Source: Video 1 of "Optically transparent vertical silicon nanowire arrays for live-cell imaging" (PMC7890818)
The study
The authors make arrays of upright silicon nanowires, transfer them from opaque silicon onto transparent glass, and film living cells on them by phase contrast microscopy to compare cell behaviour with that on flat glass.

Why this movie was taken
It is the flat control, without nanowires. Living MDA-MB-231 cells (a highly metastatic human breast cancer line) are cultured on a flat glass substrate. It is a single-panel, greyscale, label-free phase contrast time-lapse: no fluorescent marker is used, and brightness reflects optical phase differences, with bright halos possible around cell edges. The field is stated as 215 × 162 µm. The file has 261 frames; no clock or scale bar is seen in the first and last frames. The frame interval is not given in the available text; the paper's cell measurements are averaged over 24 h, but whether this movie covers exactly that period is not stated.

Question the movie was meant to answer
How do individual cells on plain flat glass look and behave over time, as a reference for cells on nanowires?

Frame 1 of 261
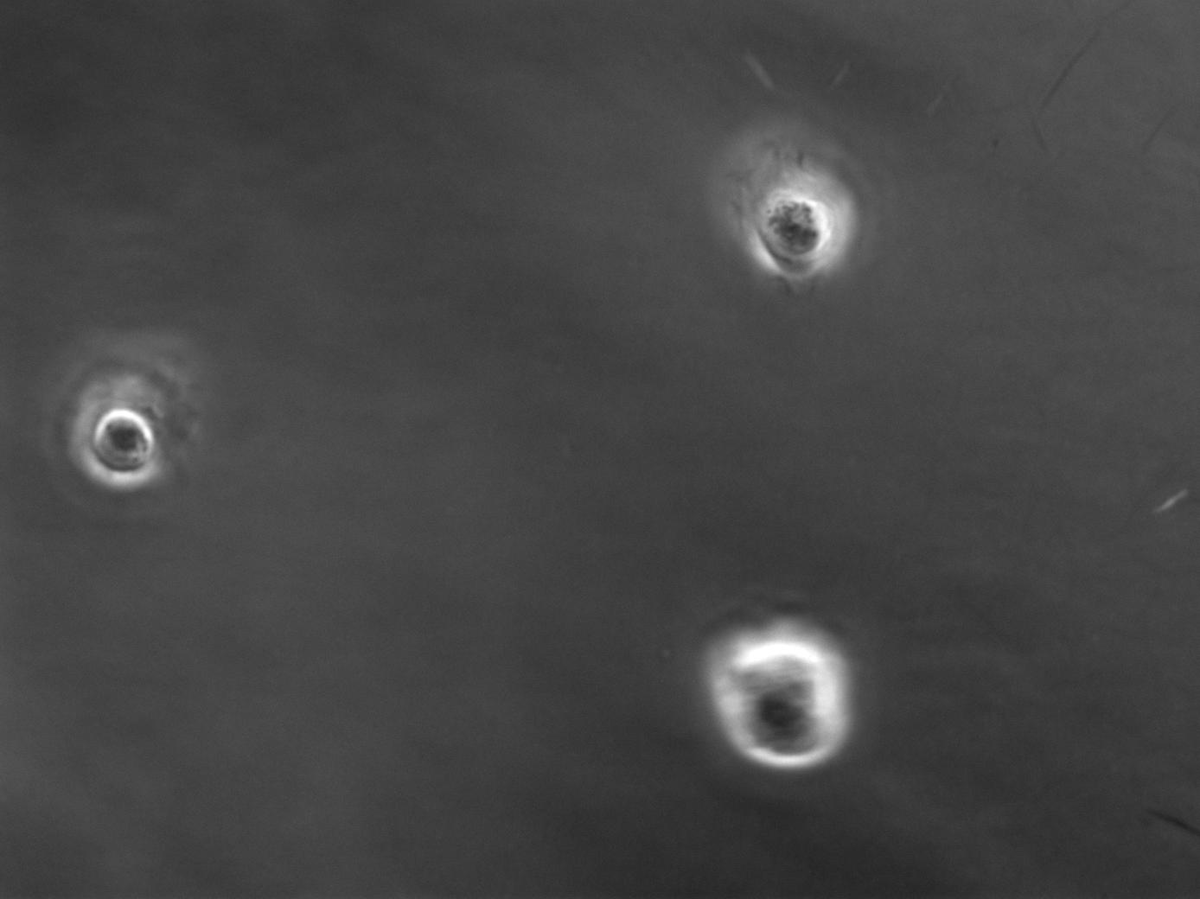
Three MDA-MB-231 cells sit far apart on bare glass, all still compact and rounded, most likely recently seeded and only beginning to attach, although time since plating is not given. In phase contrast, thick rounded cells retard light strongly, hence the dark bodies with intense halos. The two smaller cells have bodies roughly 11–14 µm across, each with a faint, uneven fringe beside it that could be a first thin lamella or just out-of-focus diffraction. The lowest cell is the bulkiest and most blurred, consistent with a body standing tall above the focal plane; it could be loosely attached or rounded for mitosis, and a single frame cannot decide.

This line came from a metastatic breast carcinoma and is mesenchymal in character, with little E-cadherin, so its cells typically migrate singly. On glass coated by adsorbed serum proteins, integrins normally engage the surface, Arp2/3-driven actin polymerisation pushes out lamellipodia, focal adhesions anchor them, and myosin II contraction pulls the rear forward. None of these molecules is labelled here; only shape and position can report on them. With no nanowires to limit contact or deform the membrane, the movie will show baseline spreading, polarity, motility and perhaps division. At present no cell is visibly elongated or polarised.

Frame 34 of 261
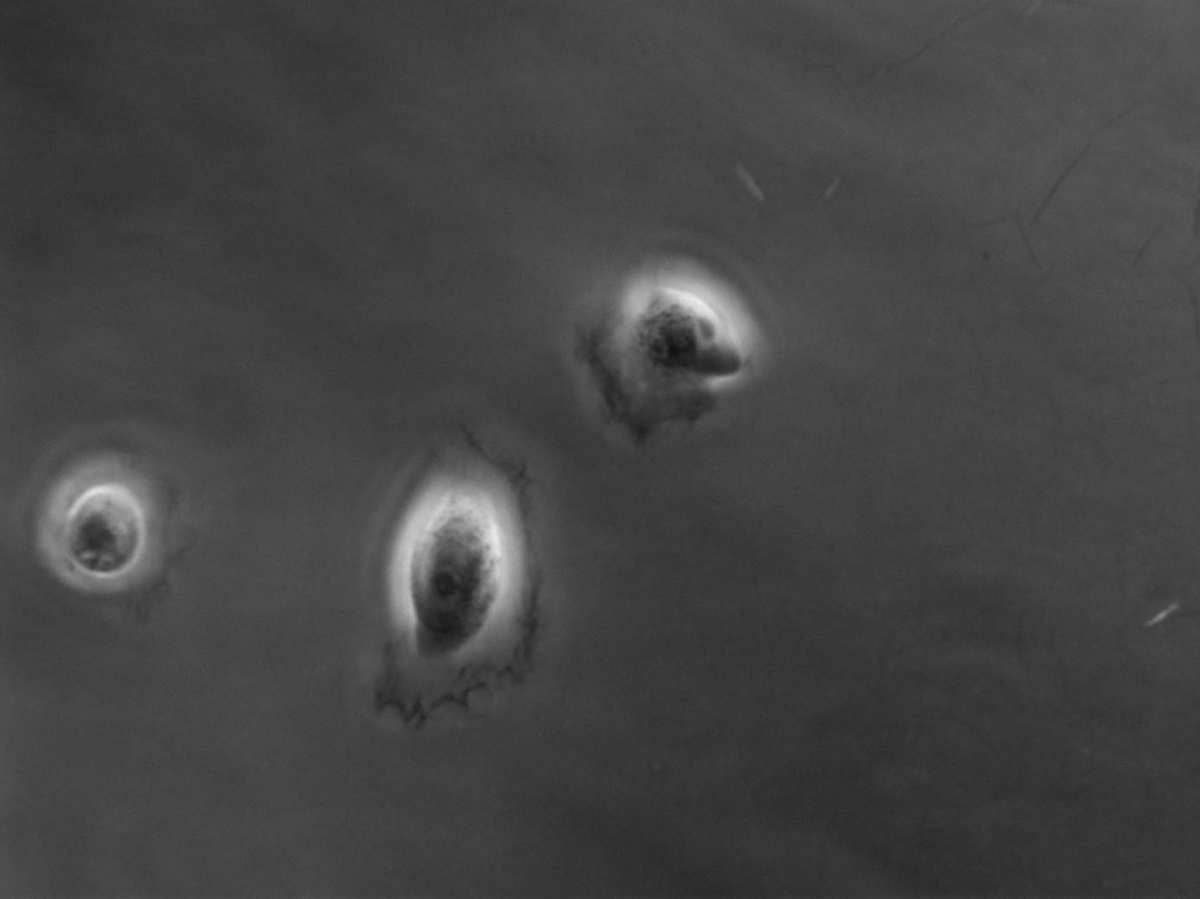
The cells are passing from attachment to polarised migration, each at its own pace. The bulky cell was still floating loosely: it swept across the glass as a round body of unchanged size, about 20–40 µm per frame, then stopped and attached within the first five frames. That is flow-driven drift, far too fast for crawling, and it argues against mitosis.

Once settled, that cell spread as a ring of ruffled lamella, suggesting actin polymerising on all sides, then flattened into a broad fan. The fan narrowed to one front, and its opposite end recoiled about 25 µm in one frame, probably as myosin II tension broke its adhesions. It next stretched broadside until a ruffled end met or nearly met the leftmost cell's fringe. That end narrowed to a point and snapped back about 15 µm, and the cell turned its ruffles elsewhere. Contact inhibition of locomotion fits this, but one encounter with uncertain touch leaves it unproven.

The upper cell protruded at two ends until one won; its opposite tail pulled in, leaving a ruffled front and a rounded bulge behind. It advanced roughly 18 µm, allowing for a shift of the whole field. The leftmost cell stays round and nearly stationary, its fringe coming and going.

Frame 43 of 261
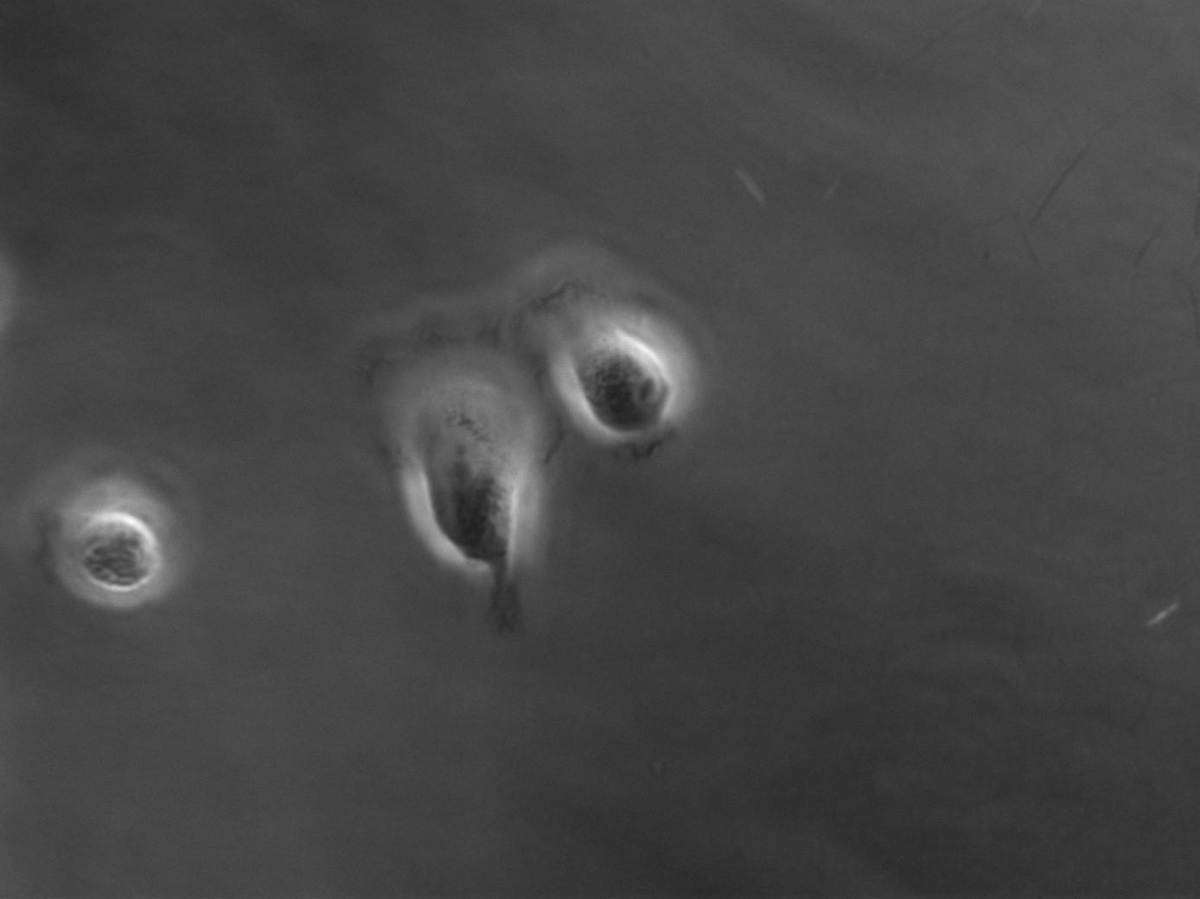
The central cell has reversed its polarity, showing that its earlier ruffled front was not yet a stable commitment. A new lamella grew at the opposite end, toward the upper cell, and for a time both ends pulled against each other, stretching the cell. The old front then narrowed into a thin tail, and the body moved about 15 µm toward the new front. Probably Rac-driven actin assembly strengthened at one end while myosin II contraction and adhesion release freed the other.

The upper cell drew in its rear bulge and then a pointed tail, moving about 10 µm toward its neighbour. Their lamellae now meet or nearly meet. Its main ruffles have shifted along the edge, but contact inhibition remains unproven.

A round cell crossed the field at roughly 25–40 µm per frame without spreading, almost certainly carried by fluid flow. It travelled in the same general direction and at a similar rate to the bulky cell before that cell attached, so loosely held cells are evidently being swept along. The leftmost cell still protrudes weakly and stays round.

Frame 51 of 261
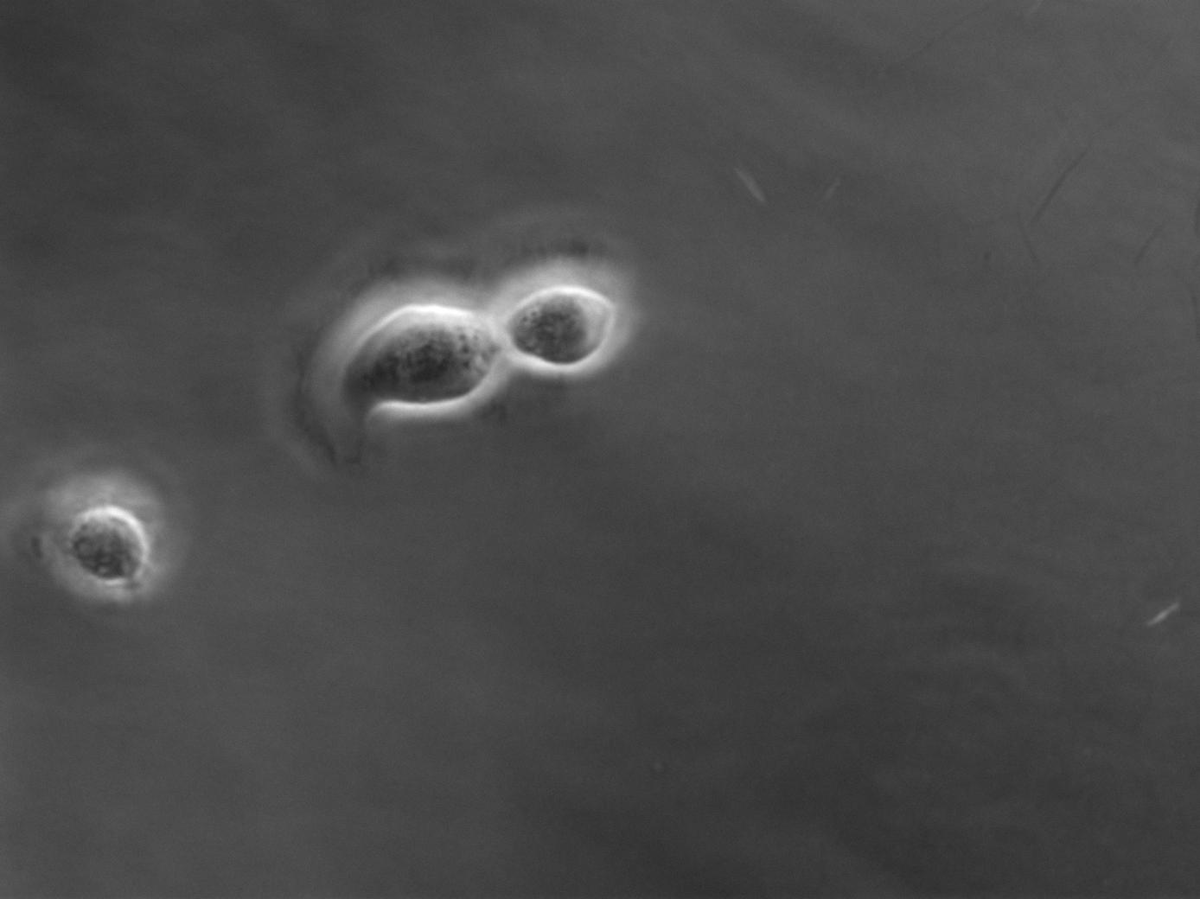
The central cell has completed its reversal by releasing its old rear. Its tail first thinned and stretched as the body pulled away, then recoiled roughly 20 µm within about one frame. Such slow loading and sudden recoil suggests myosin II tension building until the last adhesions gave way. The body advanced about 24 µm, swung broadside and briefly protruded at both ends. The end facing its neighbour then lost its ruffles, while the free end kept a broad, curved lamella.

The upper cell shortened and rounded abruptly, probably as its own rear detached, and moved about 16 µm in a similar direction. The bodies now abut at a narrow neck. This is contact, not cytokinesis, because both cells can be traced back separately. Losing protrusion at the contact fits local contact inhibition, but the pair has not separated, so full repulsion is unsupported. Whether they adhere to each other is unknown.

The leftmost cell still ruffles without appreciable spreading or travel.

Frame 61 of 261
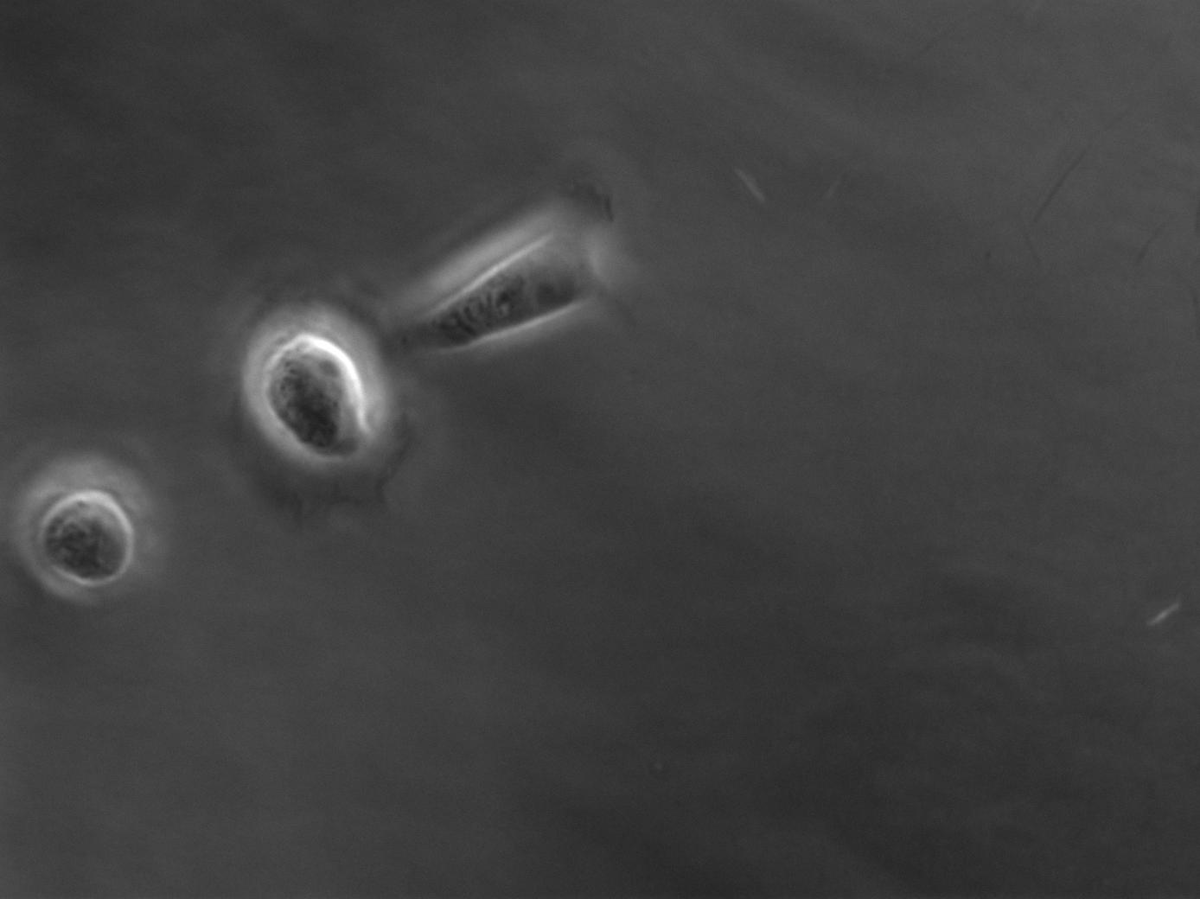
The bodies of the touching pair have moved apart, with each cell putting its protrusion on the side away from the other. This is the sequence expected of contact inhibition of locomotion and strengthens the earlier, weaker case, although one encounter cannot exclude coincidence. The bodies still abutted at first, then a gap opened and their centres moved from about 24 to 40 µm apart.

The central cell travelled about 21 µm. It briefly compacted behind a dark, heavily ruffled lamella, re-expanded, then contracted within one frame to a compact oval with its lamella swung round to one flank, so its steering remains labile.

The upper cell advanced its far end and flattened into a wedge about 35 µm long, with a broad ruffled front and a tail tapering toward its former partner. Its weaker halo fits a thinner, better-spread body. The tail tip still lies within a few micrometres of the central cell's edge, so the parting may be incomplete and weak cell–cell adhesion cannot be excluded. In neural crest cells, N-cadherin contacts lower Rac1 activity locally (PMC2913244). MDA-MB-231 cells lack classical cadherins (PMC2656544), so any similar signal here would probably need another receptor.

The leftmost cell remains round and unspread.

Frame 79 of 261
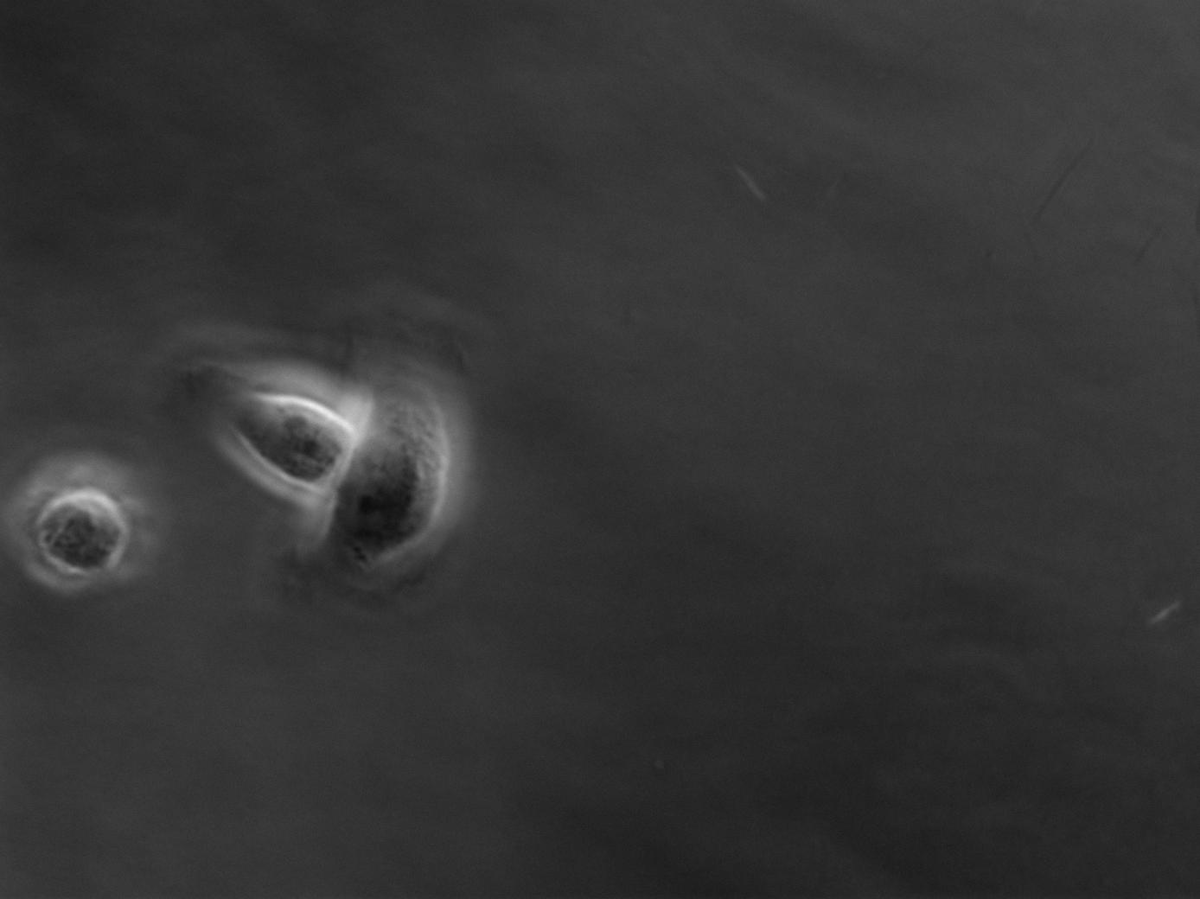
The upper cell has snapped back onto its partner, so the move apart was not completed. First it stretched from about 41 to 56 µm, thinning while its tail stayed beside the central cell. Its front then narrowed and recoiled roughly 35–45 µm between two consecutive frames, and within two or three more frames the cell was a compact ball about 15 µm across against its partner. Myosin II tension probably broke the front's adhesions while the tail held, reversing the usual rear release. The tail may have been anchored to the partner or just to the glass beneath it, so cell–cell adhesion remains possible. Ruffles appeared at the old tail end within about a frame of the recoil, so protrusion was taken over there almost at once.

The central cell's lamella had meanwhile swung around its body, and soon after the recoil it too rounded briefly. Both cells then polarised outward: the smaller became a wedge with its ruffled front pointing away from its partner, and the larger flattened into a crescent with a broad lamella on its free side. This repeated outward polarity strengthens the case for contact inhibition of protrusion, although the bodies still abut. The leftmost cell remains round.

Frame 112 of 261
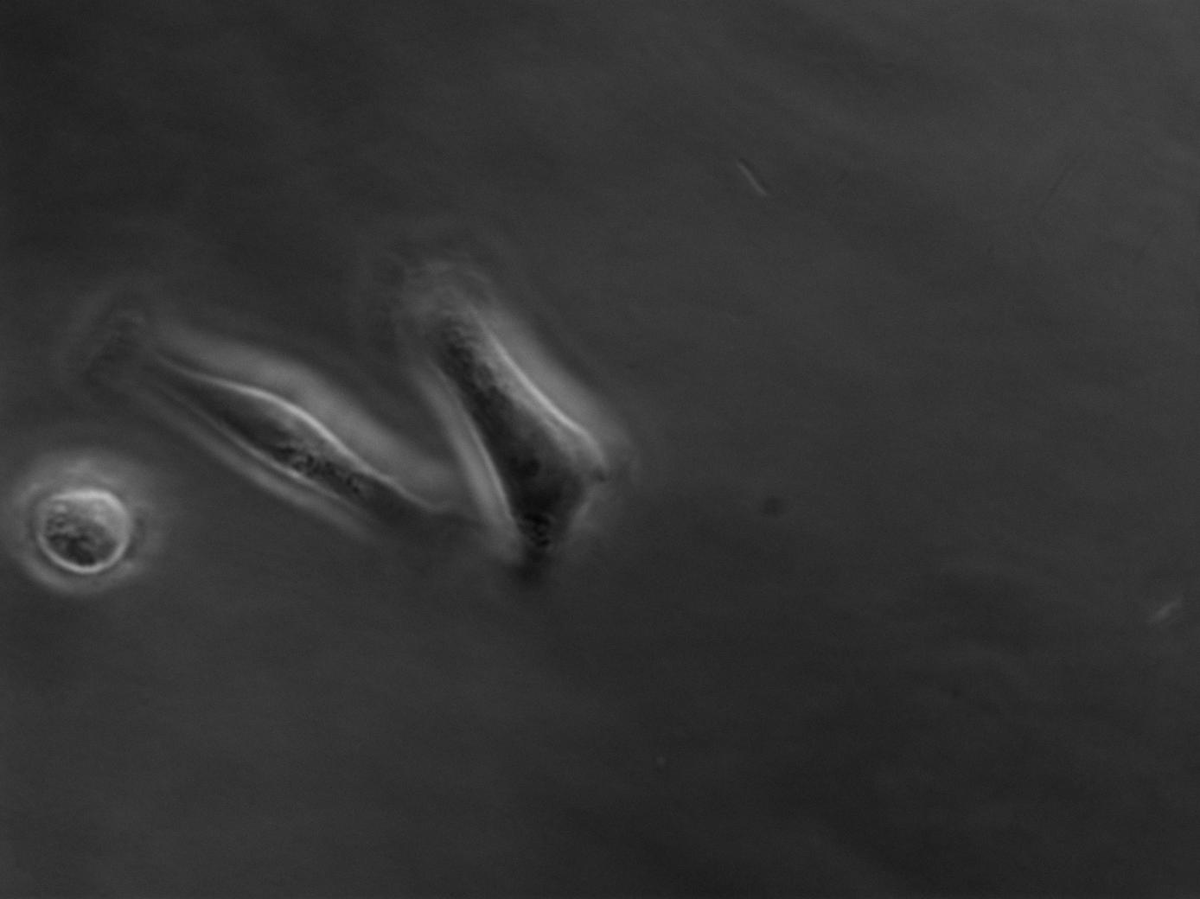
The smaller cell is being stretched between a protruding front and a rear that stays with its partner, so it polarises without travelling. Its body lengthened from about 25 to over 50 µm while its centre barely moved: the ruffled front advanced roughly 16 µm, and the tail tip shifted some 20 µm or more in the opposite direction as the larger cell moved away. A tail fixed to the original glass would not follow, which makes cell–cell attachment more plausible than before, although the thin sheet beside the tail could also be a second protrusion.

The larger cell swung its lamella along its flank, then compacted abruptly into an oval about 20 by 28 µm, probably as myosin II contraction detached part of its edge. It re-spread from opposite ends into a roughly 50 µm cell with a third, smaller corner, having moved about 23 µm. These competing protrusions run across rather than directly away from its partner, so contact inhibition explains its steering only partly. The leftmost cell remains round and stationary.

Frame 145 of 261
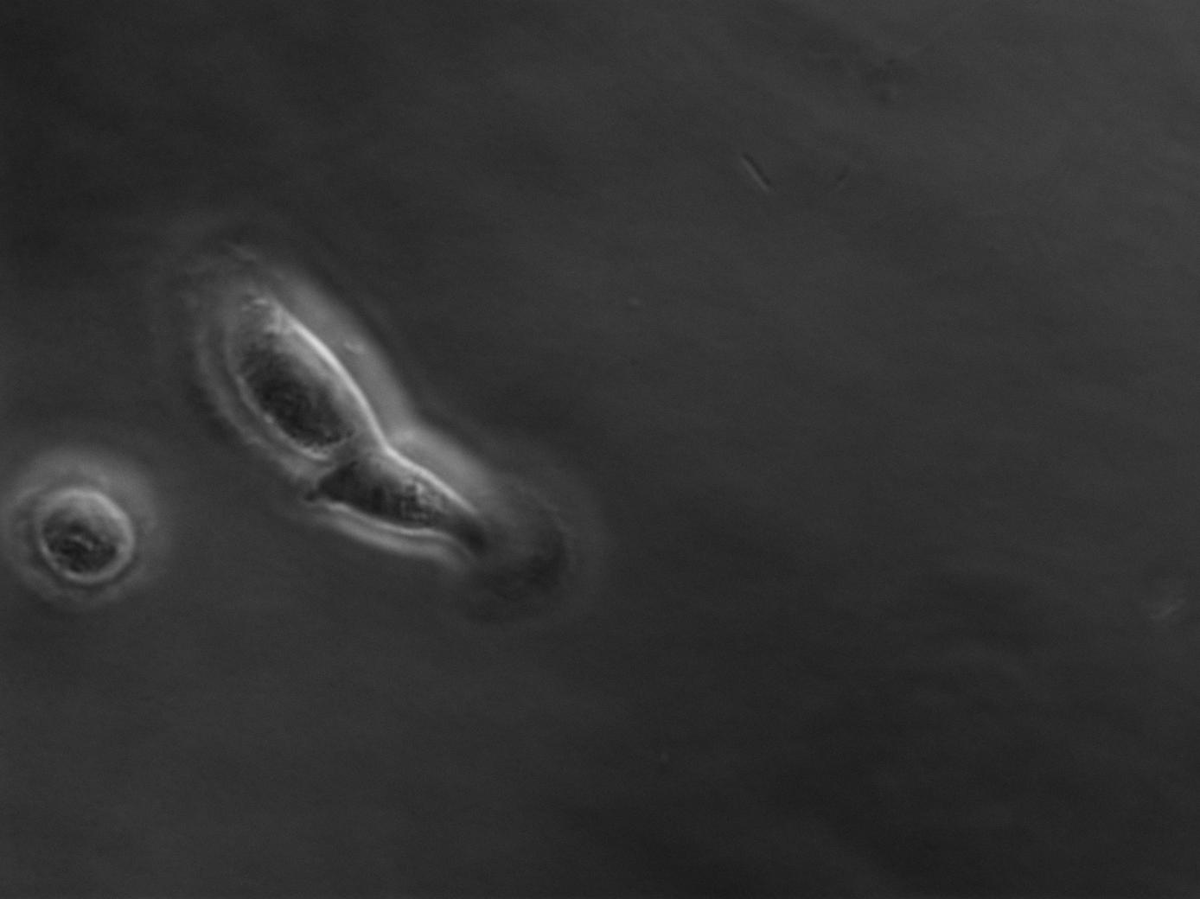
The smaller cell has reversed polarity. Its end beside the partner grew into a broad ruffled lamella, advancing about 14 µm, while the opposite front narrowed to a thin stalk. The stalk's tip held its place for many frames, then retracted roughly 40 µm within a single frame at the end of the interval, probably as myosin II tension overcame its last adhesions.

The larger cell made room early on by rounding abruptly into a ball about 19 µm across, displaced some 25 µm toward its far end. Prompt re-spreading as one undivided cell argues for detachment rather than mitosis. The smaller cell stayed stretched when its partner left, so its near end was by then held mainly to the glass as a second protrusion, and any attachment to the partner was weak.

The larger cell then repolarised as a fan, swung its lamella around and lengthened until its narrow end met its partner's flank. Its far end then pulled in by about 10 µm, compacting it onto that flank, before it stretched again alongside. The cells now lie end to end, with protrusion mainly on free sides. Outward polarity again fits contact inhibition, but the smaller cell's reversal began before this renewed contact. The leftmost cell remains round.

